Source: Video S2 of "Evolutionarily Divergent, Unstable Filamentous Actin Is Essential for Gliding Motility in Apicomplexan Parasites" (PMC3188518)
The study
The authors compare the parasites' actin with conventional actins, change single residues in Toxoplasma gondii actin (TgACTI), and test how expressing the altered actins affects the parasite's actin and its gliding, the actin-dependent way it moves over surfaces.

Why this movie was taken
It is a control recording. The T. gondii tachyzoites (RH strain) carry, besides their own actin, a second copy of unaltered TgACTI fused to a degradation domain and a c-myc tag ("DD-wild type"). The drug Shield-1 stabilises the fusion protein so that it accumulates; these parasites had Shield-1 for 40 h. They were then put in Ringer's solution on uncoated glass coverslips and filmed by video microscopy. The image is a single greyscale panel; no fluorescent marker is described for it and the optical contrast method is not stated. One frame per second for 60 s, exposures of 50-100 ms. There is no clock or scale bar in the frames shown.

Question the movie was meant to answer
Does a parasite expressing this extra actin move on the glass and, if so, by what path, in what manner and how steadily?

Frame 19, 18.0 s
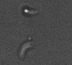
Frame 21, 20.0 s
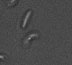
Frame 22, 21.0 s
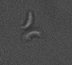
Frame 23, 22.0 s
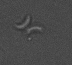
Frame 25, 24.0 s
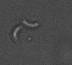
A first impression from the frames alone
The rear lands where the front lay one roll earlier, so the cell walks on its own footprints. Seen: at each completed roll the rear lies close to where the front lay at the previous roll. The gap is about 1-1.4 µm for the first three cycles and roughly 0.1-0.7 µm for the other six (assuming a 7 µm body; reading error about 0.4 µm). The stride is about one body length whether the cycle takes 4 or 5 s. Smooth gliding with a roll at arbitrary times would not give this register. Inference: an adhesion made at the front during the roll may stay fixed on the glass while the body slides past it, and its arrival at the rear may permit or trigger the next roll. Polar-adhesion models of helical gliding predict something similar. A roll set purely by the geometry of a stiff crescent could also give one body length per turn. Motor and adhesion rate would then set the pace but not the stride.

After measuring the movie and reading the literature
Gliding parasite advances one body length per roll
In all nine flips scored in one corkscrewing Toxoplasma cell, the tail came down within a fifth of a body length of where its head was one flip earlier, which fits the already described one-body-length cycle of helical gliding.

First the limits: adhesions are not visible in this movie, so the proposed cause cannot be tested, and the only other scorable helical cell does not repeat the pattern.

One Toxoplasma cell rests, glides in an arc on its side, and from frame 16 corkscrews round the field. I tracked both ends. In 9 of 9 cycles at the reader's landing frames the rear lies within 0.2 body length of where the front lay at the previous landing; the median is 2.0 px on a 17 px body, 0.12 body length. Taking the landing at the first still frame of the rear, usually one frame earlier, weakens this to 6 of 10, median 0.17 and maximum 0.43. Other offsets are worse (8.6-15.5 px), and random phases rarely match it (P = 0.013). The glass speck does not move. The observation stands for this cell, with gaps a little larger than first read.

Part of it is unavoidable. In a circular glider that never rolls (Video S1) the rear also passes within 1.35 px of an earlier front position, because a gliding cell follows its own track. The extra content is that a roll cycle carries the rear 1.03 body lengths (CV 4%), so the passage falls at landing. Independence of stride from cycle time fails for front and centroid, which go further in the three 5 s cycles (p=0.024), and one frame per second barely resolves 4 from 5 s.

In Video S6, one stabilised-actin mutant cell, 0 of 2 cycles show the register: gaps are 0.46-0.47 and 0.55-0.80 body length, whichever landing frame is used. In the main movie the rear also ran about two body lengths before the first roll, though in circular gliding. Neither favours a rule that arrival at the rear triggers the roll. A stiff crescent rolling by geometry alone remains an adequate rival.

The source paper shows this movie as the helical composite of Fig. 10A, eleven numbered turns joined end to end, but says only 'numerous corkscrew motions'. The nearest paper opened, PMC9839348, already states that a helical glider moves one body length while rotating and then flips, and that a substrate-fixed adhesion is passed from front to rear before a new apical one forms. What is left is one number from one cell.

Verdict: a real measurement of a known cycle. Whether stabilised actin lengthens the stride per flip is a question for many cells.

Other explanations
1) Pure geometry: a stiff crescent turning 180 degrees per arc advances one length with no discrete patch. Compatible with all measurements; not separable at 1 frame/s without contact imaging. 0.4 that it is sufficient alone.
2) Track following: any glider's rear passes over earlier front positions. In circular Video S1, without rolls, the rear passes 1.35 px (median) from an earlier front position, lag 4 s. Explains much of the footprint effect, not its timing at landing. 0.9 that it contributes.
3) Chance or choice of landing frames: phase scan and random-phase null speak against it (p=0.013); the drop to 6 of 10 at one frame earlier speaks for some effect of choice. 0.05 as full explanation.
4) Drift or splicing: the glass speck stays at (29,38) and no repeated frames appear in frame differences. 0.01.
5) Constant speed with timing setting the stride: front and centroid agree, rear does not. 0.15.

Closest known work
Nearest: PMC9839348 (Stadler 2022, opened). Same: the 2D helical glider moves forward one body length while rotating, then flips back (citing Hakansson 1999); the adhesion stays fixed while the cell slides over it (citing Tosetti 2019, Pavlou 2020); on reaching the rear, a new apical site forms and the cycle begins again. Differs: its own data are 3D and it gives no rear-to-previous-front gap on glass. What is left as new: only the numerical gap in one cell (0.12-0.17 body length).
PMC3906025 (opened): arc, 180-degree rotation, lift, flip; no stride. PMC11631758 (opened): actin-flow model; helical gliding starts with left-side contact. PMC2858701 (opened): helical composites in the same kind of assay. PMC5242020 (opened): 2D helical speeds and trajectories.
Hakansson 1999, Tosetti 2019 and Pavlou 2020 were not opened; known through PMC9839348.

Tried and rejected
Second parasite in the main movie: moves sideways to its long axis (frames 25-33), so drifting; not scored. Video S3 second cell, re-inspected: rises broadside in frames 50-59, so not a helical glider. S6 second landing: frames 57-60 show the front swinging about a nearly fixed rear, so frames 57, 58 and 60 were all tried; none gives register. S6 lift-onset register (rear at 16 about 2 px from front at 9-10; rear at 57 about 1.4 px from front at 45-46) is what track following predicts. 'Motor sets pace but not stride': not sustained.

